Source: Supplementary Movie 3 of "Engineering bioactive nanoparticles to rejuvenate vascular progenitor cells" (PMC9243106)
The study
The authors use endothelial colony-forming cells (ECFCs) grown from human umbilical cord blood of normal pregnancies or pregnancies with gestational diabetes mellitus (GDM). They attach lipid nanoparticles to the cell surface, loaded with the TGF-β inhibitor SB-431542 (SB-NPs) or with vehicle only (Vh-NPs), and test what the drug does to cell behaviour.

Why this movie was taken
It is one of four wound healing films (normal or GDM cells, each with Vh-NPs or SB-NPs). This one shows GDM-ECFCs with Vh-NPs, the no-drug control. One panel, time-lapse brightfield: a cell sheet with a vertical cell-free gap. The nanoparticles carry the red dye Dil; the orange-red signal is probably this dye, but the paper does not state the colours for this movie. The printed clock runs from 0:00 to 14:00, read as hours after wounding. The scale bar label is hard to read; the matching figure gives 1 mm.

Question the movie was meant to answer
How do GDM-exposed cells carrying drug-free nanoparticles behave around the gap over 14 h, and how much does the gap change?

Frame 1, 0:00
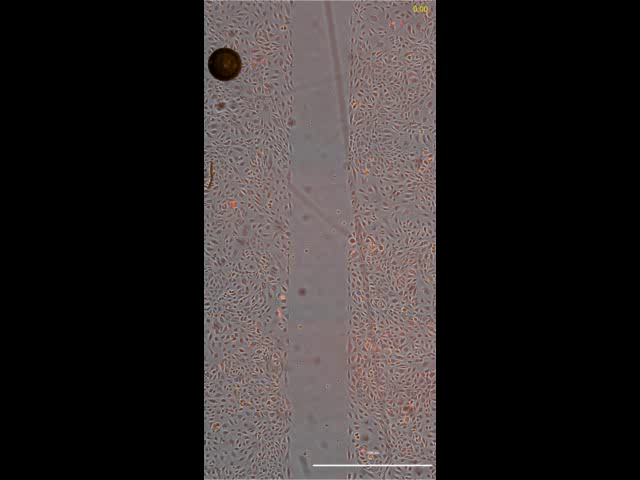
Endothelial colony-forming cells are highly proliferative vascular progenitors that form a cobblestone-like sheet, held together by cell-cell junctions and to the dish by focal adhesions. When a sheet gains a free edge, endothelial cells in other assays respond within hours: border cells lose contact on one side, extend Rac- and actin-driven lamellipodia into the space and pull on followers through VE-cadherin junctions. Over 14 h, migration and spreading should contribute more than division. TGF-β signalling through ALK5, the receptor that SB-431542 blocks, can restrain endothelial migration and growth. These GDM-exposed cells carry drug-free particles, so that pathway is left uninhibited, and the film gives the baseline against which SB-NPs are judged.

At time zero the two sheets are dense and nearly confluent, with mostly spindle-shaped to oval cells in locally aligned patches. They face each other across a gap of about 0.5 mm, judged from the 1 mm bar. Both margins are fairly straight, and the gap holds only a few scattered round bodies, perhaps loose cells or debris, so the cells have not visibly begun to invade. The probable DiI signal is patchy, strong on some cells and faint on others, suggesting uneven particle loading; it reports carrier, not drug activity.

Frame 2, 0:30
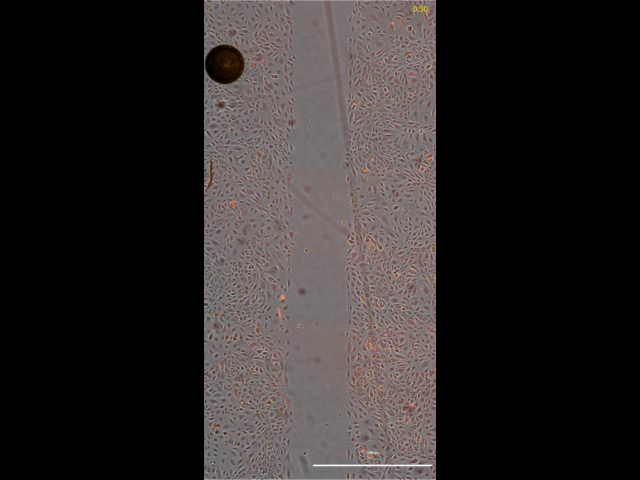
The GDM-exposed cells are already motile, but neither sheet has started a net advance: both margins hold their places and the gap keeps its width within what I can measure. Inside the sheets, many cells have changed angle, shape or spacing relative to their neighbours, while the more strongly DiI-marked clusters stay about where they were. This looks like local reshuffling, probably actin-driven crawling as cell-cell junctions are remodelled, rather than flow toward the wound.

Most border cells still lie with their long axes along the edge, and no broad lamellipodia are resolved, although thin ones could be missed at this magnification. A lag is plausible, because border cells in other endothelial wounds must first repolarise and build new adhesions. Half an hour is too short to blame GDM exposure or uninhibited TGF-β signalling. The enlarging dark sphere is probably a gas bubble, not a cellular response.

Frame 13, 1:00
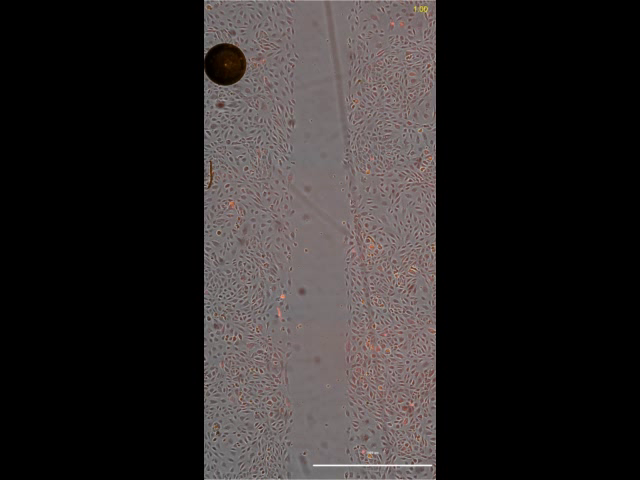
The GDM-exposed cells are probably making their first inward step. Measured against the fixed scratch marks on the dish, parts of both margins sit slightly further into the gap, by about a cell length or less. That is only a few percent of the gap's width on each side and close to what I can measure, so it is a tentative start.

The front moves as a loose but continuous sheet: border cells stay next to their neighbours and none has broken away into the space. Many border cells on the bubble side still lie parallel or oblique to the edge. This advance therefore probably comes from spreading and short crawling steps, before clear leader cells form. Relaxation of crowding in the dense sheet could also push the edge out.

Farther back, cells continue to change places and angles without a shared direction. The brightest DiI-marked bodies beside the bubble-side margin do not move at all while their neighbours do. They may be stuck particle aggregates or dead cells, so they say little about whether the living sheet is flowing.

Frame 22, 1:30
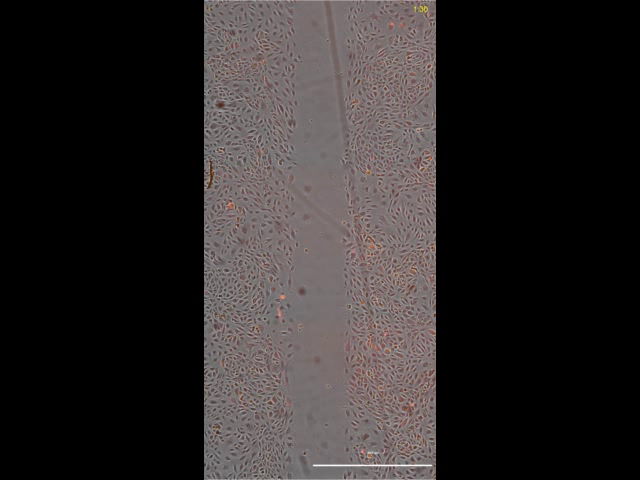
The GDM-exposed cells keep creeping into the gap, which makes the tentative step at 1:00 more convincing. On the margin with the clearest view, several border cells that can be followed between frames sit roughly 10–20 µm further in, less than a cell length, and the opposite margin also appears to edge inward. The border cells remain elongated along or oblique to the edge and beside their neighbours, with no clear leader cells. This still fits a cohesive front spreading and crawling in short steps, probably with new adhesions forming at its free side.

The dark sphere has vanished, supporting the gas-bubble reading; beneath it lies a continuous, crowded patch of small cells with no hole. Whether the bubble affected their packing cannot be known, because they were hidden.

A few bright, rounded bodies have appeared within the sheet, one close to the margin. They may be cells rounding for mitosis, or detaching or dying; no division is resolved, so proliferation cannot be credited with the advance.

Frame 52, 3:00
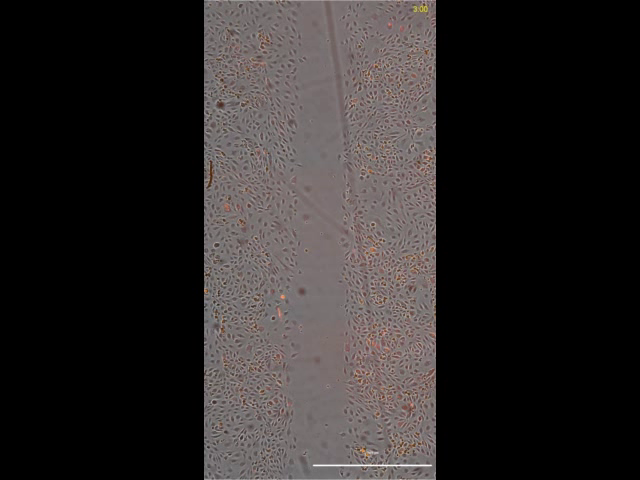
The GDM-exposed sheet is now doing two things at once. Its edges keep creeping inward, by roughly 10-20 µm per side in 90 minutes, with border cells still spread, elongated and beside their neighbours. Behind them, patches of cells are contracting. From about 2:00, small, dark-centred bodies with bright rims appear in clusters and short chains where spindle-shaped cells lay before, and these patches multiply by 3:00. Flat neighbours persist in the same areas, so defocus alone is an unlikely cause.

The cells have probably lost some adhesion or raised actomyosin tension, so they retract and thicken. Mitotic rounding should be scattered and followed by daughter pairs, so it explains these groups poorly. Stress, early death or particle-related injury are possible, and the film cannot separate them. Similar clusters of small, bright-rimmed cells are present at this time in the companion films of normal cells and of drug-treated cells, so neither GDM exposure nor uninhibited TGF-β signalling is needed to produce them. The rounded bodies at 1:30 may have been the first of these contracting cells. The narrow advance shows that the border cells remain motile despite this change behind them.

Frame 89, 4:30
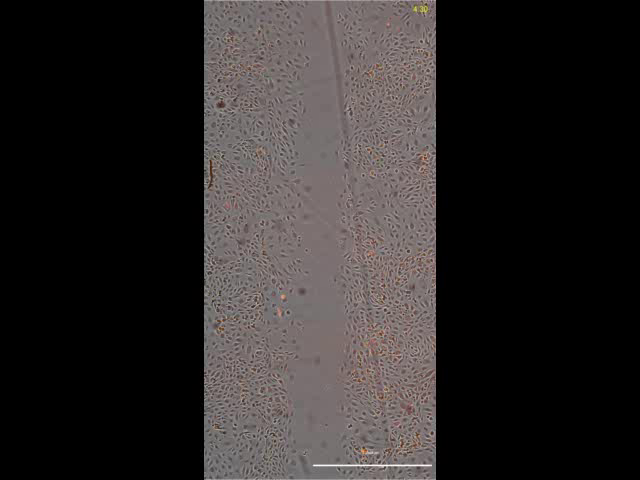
The contracted GDM-exposed cells stay contracted. At 4:00 they sit in clusters and chains of small, bright-rimmed bodies, and at 4:30 most of these groups are still at the same sites, with softer outlines and a weaker DiI signal across both sheets at once. That simultaneous softening points to focus or image quality rather than to cells flattening and rebuilding adhesions. The contraction that began around 2:00 is therefore lasting at least two hours. It leaves no obvious holes, so mass detachment is unlikely, but stress or early injury remains possible.

The margins advance by roughly 15-20 µm per side, the same slow rate as before, and the gap is now about 0.36 mm wide on average. Border cells stay spread beside their neighbours, often parallel or oblique to the edge, with no clear leaders, so slow cohesive crawling still fits.

Near the lower bubble-free margin, one isolated cell at 4:30 is a dark doublet inside a bright rim. This fits a cell in division better than the grouped contraction, although the moment of cleavage is not caught.

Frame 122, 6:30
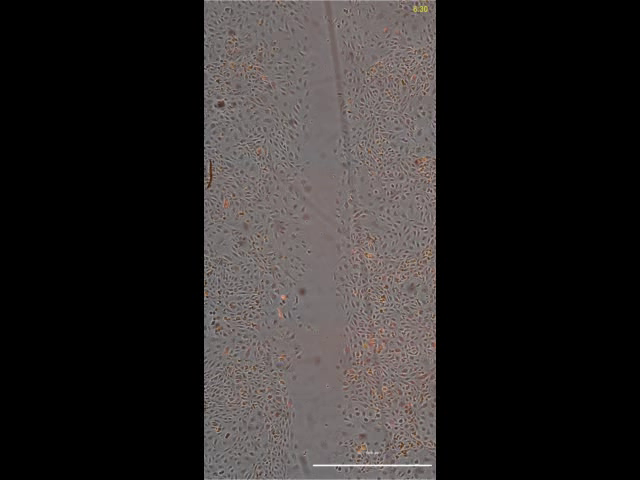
The GDM-exposed sheets keep advancing slowly, unevenly and without pause. Over these two hours the bubble-side front moves in by roughly 35 µm and the opposite front by about 15 µm, while the lowest part of the bubble-free margin barely moves. The gap now averages about 0.31 mm, from 0.25 mm in the upper wound to 0.4 mm lower down, so roughly a third of the original width has been covered. Border cells remain beside their neighbours. Their small steps add up to steady directed closure, although cells deeper in the sheets still change angle and position without a shared direction.

The groups of contracted, bright-rimmed cells are as plain at 5:00 as at 4:00 and persist in both sheets, so this is a lasting state. The DiI signal on them fades and returns with the sharpness of the picture, so it cannot be read as carrier loss.

A few cells may also be dividing. Around 5:00-6:00, isolated bright-rimmed bodies appear as close doublets, well behind the margin. Unlike the grouped rounding, this fits scattered mitosis, but no cleavage is resolved and it adds little to the advance. By 6:30 a few cells near the lower bubble-free margin also round up, probably losing adhesion locally.

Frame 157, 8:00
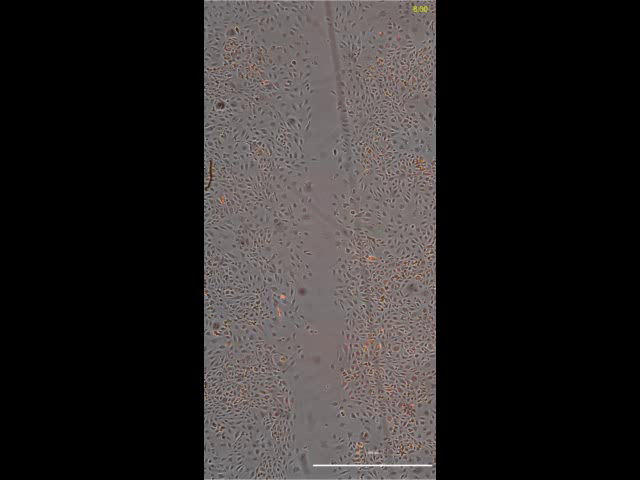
The GDM-exposed cells that had rounded near the lower bubble-free margin at 6:30 are flat again by 7:00, and their border then moves into the gap by roughly 60 µm, mostly by 7:30. This may combine respreading of contracted cells with ordinary crawling, and on this small scale it favours reversible contraction over lasting injury. Elsewhere the fronts gain roughly 20-25 µm each, border cells still lie largely parallel to the edge, and the gap averages about 0.26 mm.

Just behind the same lower margin, one cell becomes large, dark and strongly rounded at 7:00-7:30 and shows two dark halves by 8:00. This is the expected sequence for a cell that rounds up and divides. Isolated bright-rimmed doublets also appear in both sheets around 7:00-7:30; one is gone by 8:00, with flat cells at its site. Together they strengthen the case for scattered divisions.

Far from the wound, a DiI-marked group remains a crowded patch of small cells. Its outlines blur at 7:00 and sharpen again by 8:00, but the same packed cells were there at 6:30, so this is image softness rather than cells pulling together.

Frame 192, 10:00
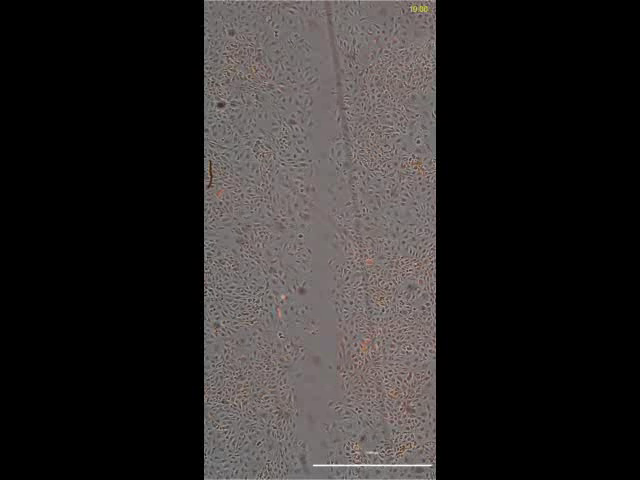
A GDM-exposed cell beside the gap gives clear evidence of division. It rounds up strongly by 8:30, and by 9:00 contains two parallel dark bands separated by a bright line, as expected when separated chromosomes or daughter cells lie side by side. By 9:30 the large rounded body is gone and two smaller, flatter cells occupy the site, probably respreading daughters. This strengthens the scattered mitosis reading. One division adds almost nothing to closure, but it shows that a cell at the margin can still cycle.

The fronts continue at the same slow pace, roughly 25 µm each over two hours. The gap remains continuous and now averages about 0.21 mm, narrower in the upper wound than lower down, so more than half of the starting width has been covered. Border cells stay beside their neighbours with no clear leaders.

The DiI-marked group far from the wound is still a tight patch of small cells at 10:00. Its outlines soften around 9:30 together with the rest of the image, so there is no sign that contraction or adhesion there has changed.

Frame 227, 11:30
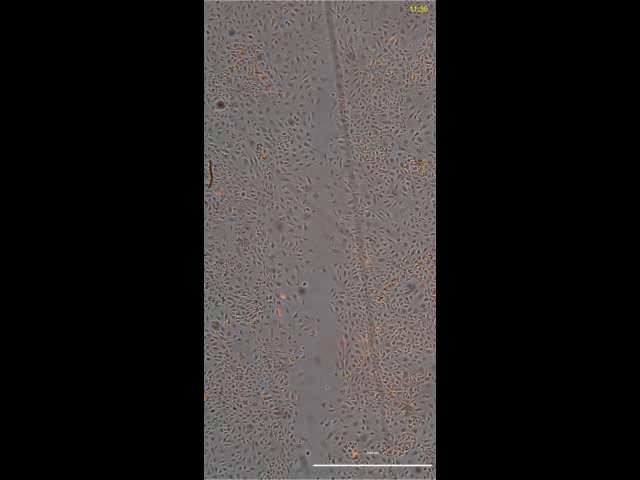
The GDM-exposed cells keep dividing near the wound while the edges creep. At 10:30, a few isolated cells just behind the bubble-side margin turn dark-centred and bright-rimmed, at least one as a close doublet. By 11:00 flat cells occupy those sites, and new rounded cells appear elsewhere by 11:30, including one at the edge lower down. Such short, scattered rounding fits mitosis better than death or the grouped contraction that began around 2:00, though no cleavage furrow is resolved.

The fronts gain roughly 15-20 µm on average and up to about 50 µm in places. The gap is now about 0.1 mm in the upper wound and 0.2-0.35 mm lower down. Border cells along the upper wound lie farther apart than the packed cells behind, so the edge probably advances by spreading and loosening, with division mainly replenishing cells.

Away from the wound, the DiI-marked patch stays closely packed while its signal gathers into fewer, brighter spots. Labelled material may be collecting inside some cells, but focus and video compression could also do this, so I would not read it as dispersal.

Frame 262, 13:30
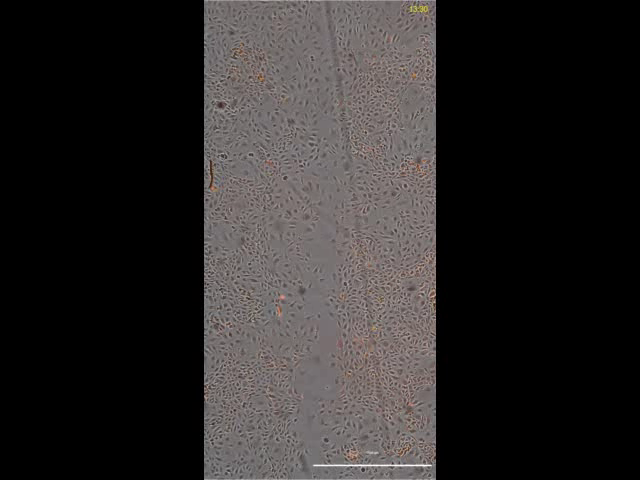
The GDM-exposed cells are closing the upper wound mainly by loosening and spreading. Sparse, flat border cells now reach within about 0.05-0.08 mm of the opposite sheet along much of the upper wound, and in places they lie no farther from the facing cells than from their own spread neighbours. The two sheets have therefore probably met there, although the thin cell edges that would prove contact are not resolved. Several of these cells point across the gap rather than along it, so some have probably polarised toward the free space. Lower down the edges have also moved in, by roughly 20-60 µm together, but 0.1-0.25 mm remains open, with a widest point of about 0.3 mm, so closure is still local.

The rounded cells seen along the wound at 11:30 are gone by 12:00. Another rounds at 12:30 and is no longer round by 13:00, while new isolated ones appear by 13:30. This quick turnover still fits scattered mitosis, although detachment could explain some losses.

Behind the upper edge, a bright DiI-marked spot gives way by 13:00 to a spotty ring of labelled cells, still present at 13:30. They may have rearranged or spread, but focus could change the signal too.

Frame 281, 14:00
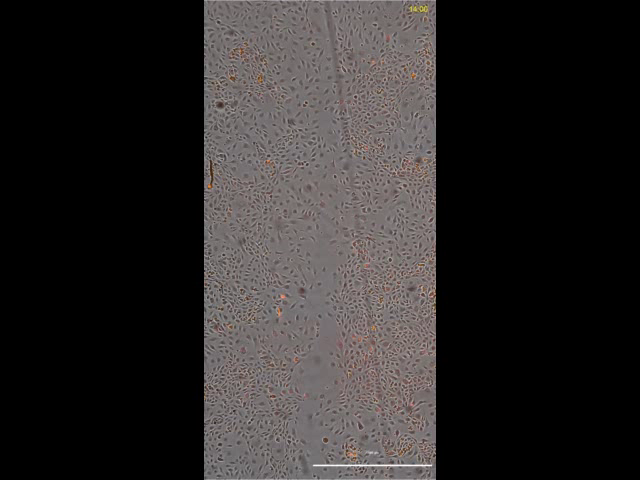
The GDM-exposed sheets finish close to sealed in the upper wound but not lower down. In this last half hour the remaining gap shrinks only slightly, near the limit of what I can measure. In the upper third, sparse, flat cells from the two sides lie about 0.05-0.07 mm apart, little more than their spacing within the sheet, so the fronts have probably met. Small cell-free islands of about 0.1 mm remain below that, and 0.1-0.3 mm of the original 0.5 mm stays open in the lower wound. Closure came mostly from slow spreading, crawling and loosening, without a lasting row of leader cells.

Behind the upper edge, a few new dark, bright-rimmed bodies appear, some as close pairs, which fits continuing mitosis. Near the lower margin, one cell becomes large, dark and tapered, perhaps contracting or retracting its tail, and a strongly rounded cell nearby persists from 13:30.

The DiI-marked ring behind the upper edge is still there, so the labelled cells really have that arrangement. Its sudden sharpening while the clock still reads 14:00 is video compression, not movement of the carrier.

These drug-free cells remain motile and probably proliferative. This film alone cannot say whether GDM exposure or TGF-β signalling sets their pace.

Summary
These GDM-exposed endothelial colony-forming cells close a gap as a cohesive but loosening sheet: border cells crawl and spread into free space, and neighbours follow. At 0:00 two dense sheets face a gap of about 0.47 mm. Cells first reshuffle in place, and a small inward step becomes convincing by 1:30. The advance is then steady, about 25 µm per hour for the two fronts together: the gap averages roughly 0.40 mm at 3:00, 0.31 mm at 6:30, 0.21 mm at 10:00 and 0.12 mm at 14:00. From about 2:00, groups of cells behind the edges contract into small, bright-rimmed bodies and remain so for hours. A cell near the lower margin rounds and probably divides between 7:00 and 8:00, a border cell does so between 8:30 and 9:30, and scattered short-lived rounding continues afterwards. By 14:00 sparse, flat cells have probably met across the upper third of the wound, while 0.1-0.3 mm stays open lower down. Spreading and crawling probably did most of the work.

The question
GDM-exposed cells carrying drug-free particles remain motile, stay beside their neighbours and narrow the gap by about 75% on average: by 85-90% in the upper wound, where the fronts have probably met, and by roughly 60-70% in the lower wound. Each front averages about 11-14 µm per hour, and no lasting row of leader cells forms. In the companion films, measured the same way, both normal-cell gaps are essentially closed by about 11-12 h, whereas this one is not at 14 h; the GDM film with the inhibitor ends with a gap of about 0.08 mm against 0.10 mm here (medians). This suggests slower closure by GDM-exposed cells and at most a small benefit from the drug in these films. One film per condition, with somewhat different starting gaps and cell densities, cannot establish either effect or assign it to TGF-β signalling.

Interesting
First, the fronts advance unequally, and the imbalance reverses along the wound. In the upper part the bubble-side sheet covers about 0.21-0.24 mm against 0.09-0.19 mm opposite; at the lower end it covers only about 0.08 mm against 0.23 mm. Local density or adhesion may therefore set speed, rather than a property of one whole sheet. I am fairly sure of the pattern, not its cause. Nuclear tracking at controlled seeding densities would test it.

Second, DiI-marked bodies behave in two ways. The brightest ones at the bubble-side margin stay fixed from 0:00 to 14:00 while the front moves beyond them, so they are probably stuck aggregates or dead cells. Another DiI-marked body, deep in the same sheet, travels about 0.2 mm away from the wound, mostly after 7:00, and ends beside a fibre; it is probably a living cell or material carried by one. DiI movement thus cannot stand in for tissue flow. Viability dye and a nuclear label would separate these cases.

Third, the grouped contraction does not reverse at 4:30: the clusters stay at the same sites and are plain again at 5:00 once the picture sharpens. Similar clusters occur in the companion films of normal and drug-treated cells, so GDM exposure is not required. Handling, crowding or the particles themselves are possible causes. Particle-free cells imaged with actin and caspase reporters would separate them.

